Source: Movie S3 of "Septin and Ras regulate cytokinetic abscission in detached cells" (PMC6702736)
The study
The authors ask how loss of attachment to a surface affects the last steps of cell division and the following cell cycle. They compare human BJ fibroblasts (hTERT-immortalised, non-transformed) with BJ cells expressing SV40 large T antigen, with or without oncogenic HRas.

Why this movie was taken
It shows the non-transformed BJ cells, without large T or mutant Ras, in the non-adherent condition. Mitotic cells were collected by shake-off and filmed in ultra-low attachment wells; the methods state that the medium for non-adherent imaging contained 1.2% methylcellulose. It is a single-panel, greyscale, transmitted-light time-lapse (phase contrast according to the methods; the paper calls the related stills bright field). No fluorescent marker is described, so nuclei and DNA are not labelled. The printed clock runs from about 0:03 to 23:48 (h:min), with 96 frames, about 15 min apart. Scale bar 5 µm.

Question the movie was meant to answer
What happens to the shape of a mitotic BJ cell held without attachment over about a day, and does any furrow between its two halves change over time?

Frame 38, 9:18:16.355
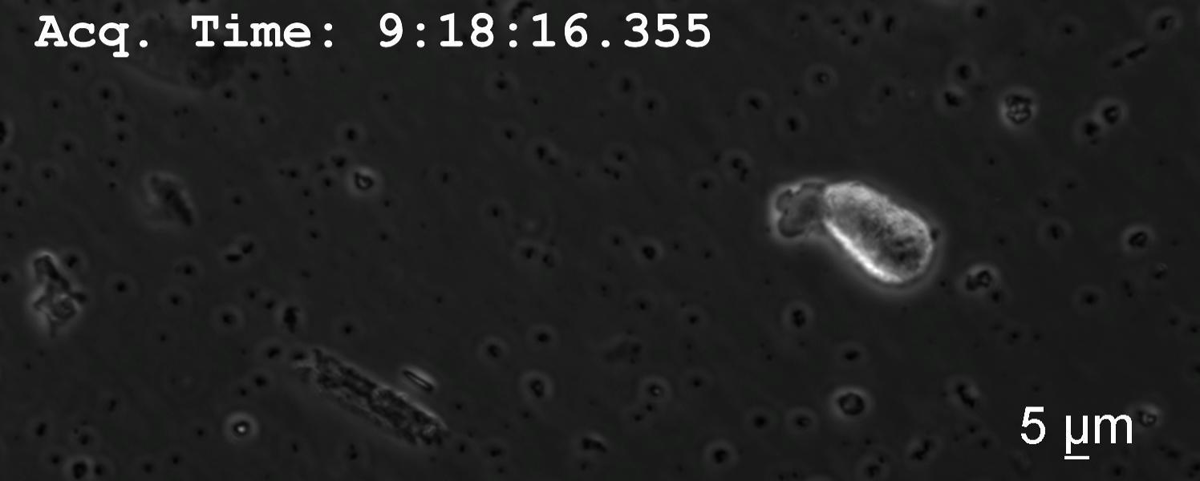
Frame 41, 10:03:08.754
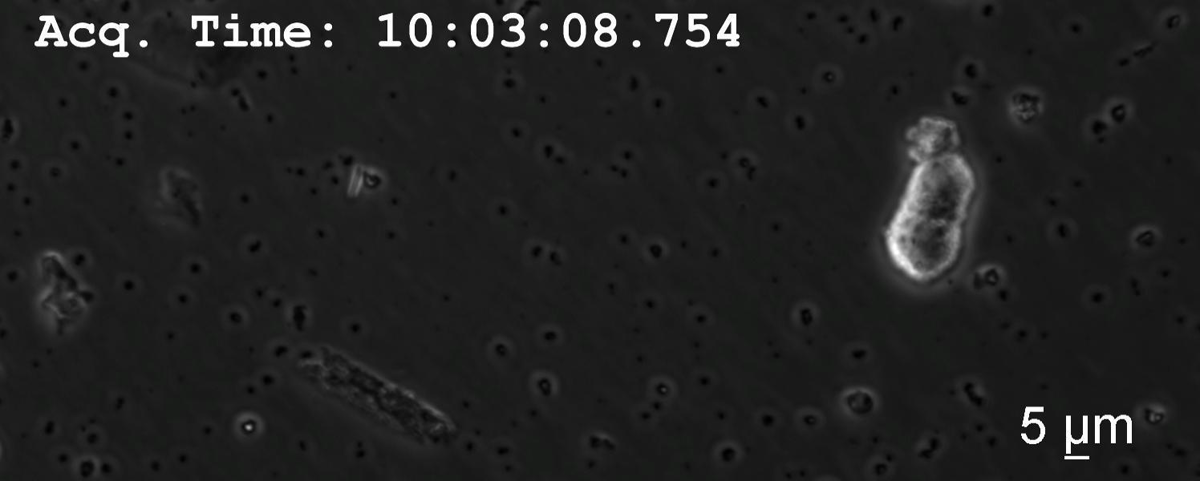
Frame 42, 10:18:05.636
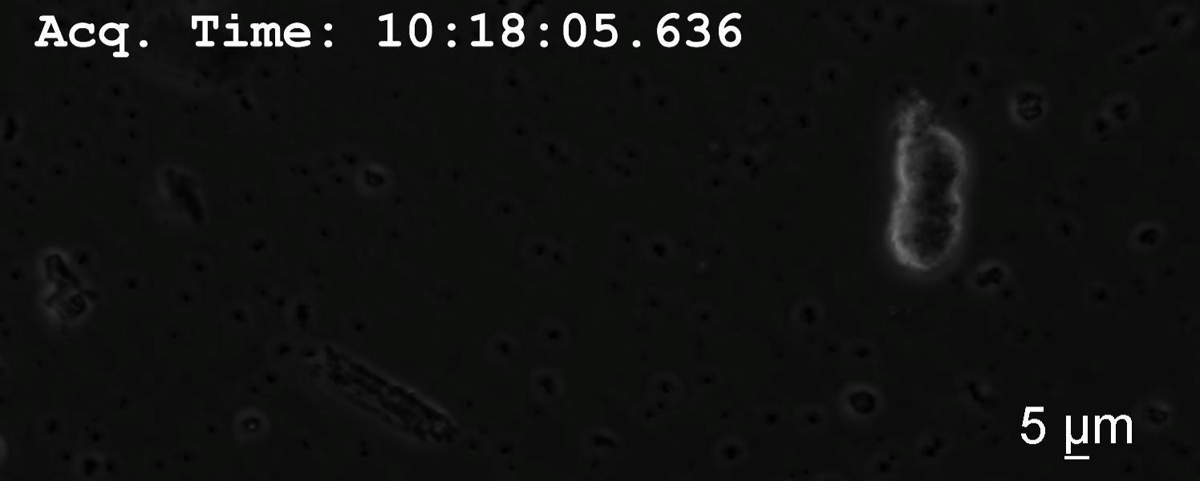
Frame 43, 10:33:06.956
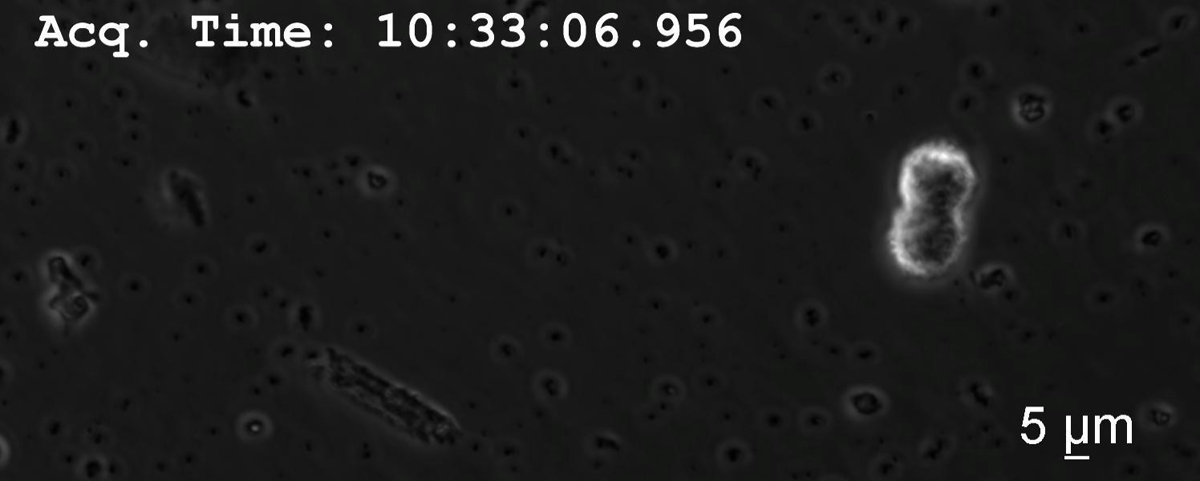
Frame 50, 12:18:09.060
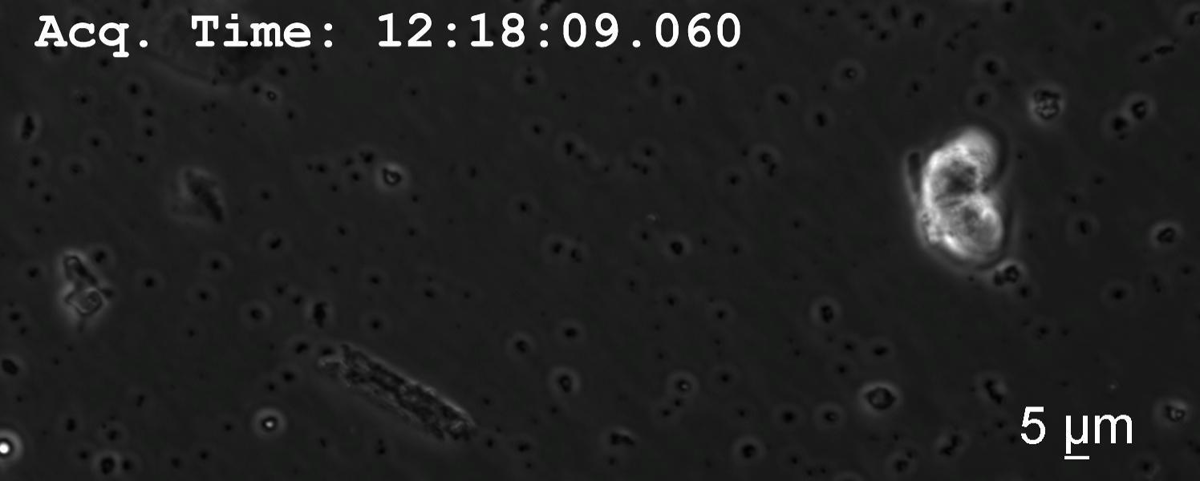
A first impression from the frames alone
Giant blebbing starts late and comes in bouts with quiet periods between. Seen: no giant bleb for about 8 h. Spheres of 8-15 µm then appear from 8:33, in bouts at about 8:30-10:30, 11:30-16:15, 19:00-20:30 and 21:00-21:45, with quieter capsule or peanut shapes between. Known: ordinary blebs cycle within about a minute or a few minutes, and detachment can promote blebbing. Inference: the delay argues against blebbing as an immediate response to shake-off. A slow change is more likely, such as rising RhoA/ROCK activity, weaker membrane-cortex linkage, a cell-cycle transition or accumulating stress. The recoveries suggest an excitable, reversible state. The background mentions shape and furrow, not this behaviour.

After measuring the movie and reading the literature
Floating fibroblast starts giant blebbing after eight hours
One normal human fibroblast (1 of 1 filmed this way), held without attachment after a failed division, showed no large blebs for eight and a half hours and then repeatedly pushed out and took back balloon-like blebs 8-15 micrometres wide; what causes this, and whether other cells do it, is untested.

This rests on one cell, 1 of 1 scorable BJ fibroblasts in the only non-adherent BJ movie. The tests that would give a cause (death reporter, light dose, fast imaging, contractility inhibition, more cells) cannot be run on these files.

For eight and a half hours the cell, unable to finish dividing, is a capsule or peanut. None of the 34 frames before frame 35 carries a sphere, and outline solidity stays at or above 0.949. At 8:33 a pale sphere about 8 µm wide appears at one pole. It grows, crumples and is taken back by frame 43, nearly two hours later. Spheres of 9-15 µm then come and go until 21:33; in all, 28 of 62 later frames show one. The late start is real, one frame later than first reported, and duplicates, dim frames or a focus jump do not explain it.

The bouts are weaker. Frames cluster more than shuffled ones (17 transitions against 30.7; without the first event 16 against 25.2, p = 0.006), but the longest gap is then only p = 0.06. In that gap solidity stays low and an out-of-focus lobe could hide a bleb. I accept clustering, not an oscillator or an excitable state.

The likeliest reading is pressure-driven blebbing in a living cell as cortex or membrane attachment drifts without adhesion. That is inference. The delay argues against an immediate response to shake-off. The main rival, slow stress or early anoikis, is supported by a surface that roughens and stays rough. Against it, blebs are reabsorbed, the cell has not fragmented by 23:48, and the paper shows BJ cells re-adhering after 24-42 h in suspension.

Other movies give a mixed answer. In BJ-LT Movie S4 protrusions are present from the start. The marked cell in S5 shows none in sampled frames over about 40 h, yet a large unmarked body there gains a sphere at about 20 h, loses it, and later bears another for hours. I therefore claim no difference between genotypes. The Ras movies are too short.

The passages and figures read (2, 3, 5) do not report blebs. At 21:03 and 21:33 this cell looks three-lobed, a small caution for lobe counts. Large reversible blebs in suspended cells are known (PMC4328143), and the group's earlier BJ paper returned no bleb passage. What is left as new is the long delay, and a slow first bleb, in one fibroblast.

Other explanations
1. Slow stress or early anoikis, including light or medium ageing, about 30%. For: onset after hours, lasting rough surface, one lobe out of focus at the end so its state is not readable. Against: repeated reabsorption, no fragmentation for 15 h, population re-adheres at 24-42 h, S5 marked cell filmed about 42 h without it (other genotype, light dose unknown).
2. Earlier blebs missed by sampling, about 10%. Against: 0 of 34 frames before and 28 of 62 after. Rare, short early blebs remain possible.
3. A cell-cycle transition, about 3%. Against: the paper reports G1 arrest in BJ and no mitotic rounding is seen; no cell-cycle marker.
4. Neighbour, debris or focus artefact, under 2%. Against: the spheres arise in place, remain joined and vanish.
The bout pattern alone may be partly an orientation and focus effect.

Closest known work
Nearest opened: PMC4328143. Zebrafish progenitors in suspension form larger and then stable blebs when contractility rises, reversibly. Same: unattached cells, large reversible blebs. Differs: LPA stimulus and 10-30 min. Left as new: only the 8.5 h delay and the near two-hour first bleb in one normal human fibroblast.
PMC10753850 (opened): commentary on Weems et al. 2023; blebs of detached melanoma cells recruit septin and support anoikis resistance. Differs: cancer cells; no late onset in the passages read. Weems et al. itself was not found.
PMC5823655 (opened): same group, BJ fibroblasts suspended 3 h then re-plated; no bleb passage returned; its time-lapse concerns re-adhesion.
PMC12191188 (opened): MSCs in suspension to 4 h; no bleb passage returned.
PMC4275901 (search result only): force fluctuations in suspended 3T3 cells.

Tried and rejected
Contrast with BJ-LT: dropped, because a large unmarked BJ-LT body in S5 also bears late spheres. Solidity as an automatic bleb detector: low in frames 66-76 without a clear sphere, so scoring is by eye. Oscillation: four unequal intervals, and the longest quiet run falls to p = 0.06 without the first event. Duplicate frames, dim frames and a focus jump as causes: rejected. S4 and the small S5 neighbours as replicates: protrusions from time 0 or persistent. S6 and S7 as controls: too short. Six literature searches on blebbing and this group's related work found no match, which does not prove absence.

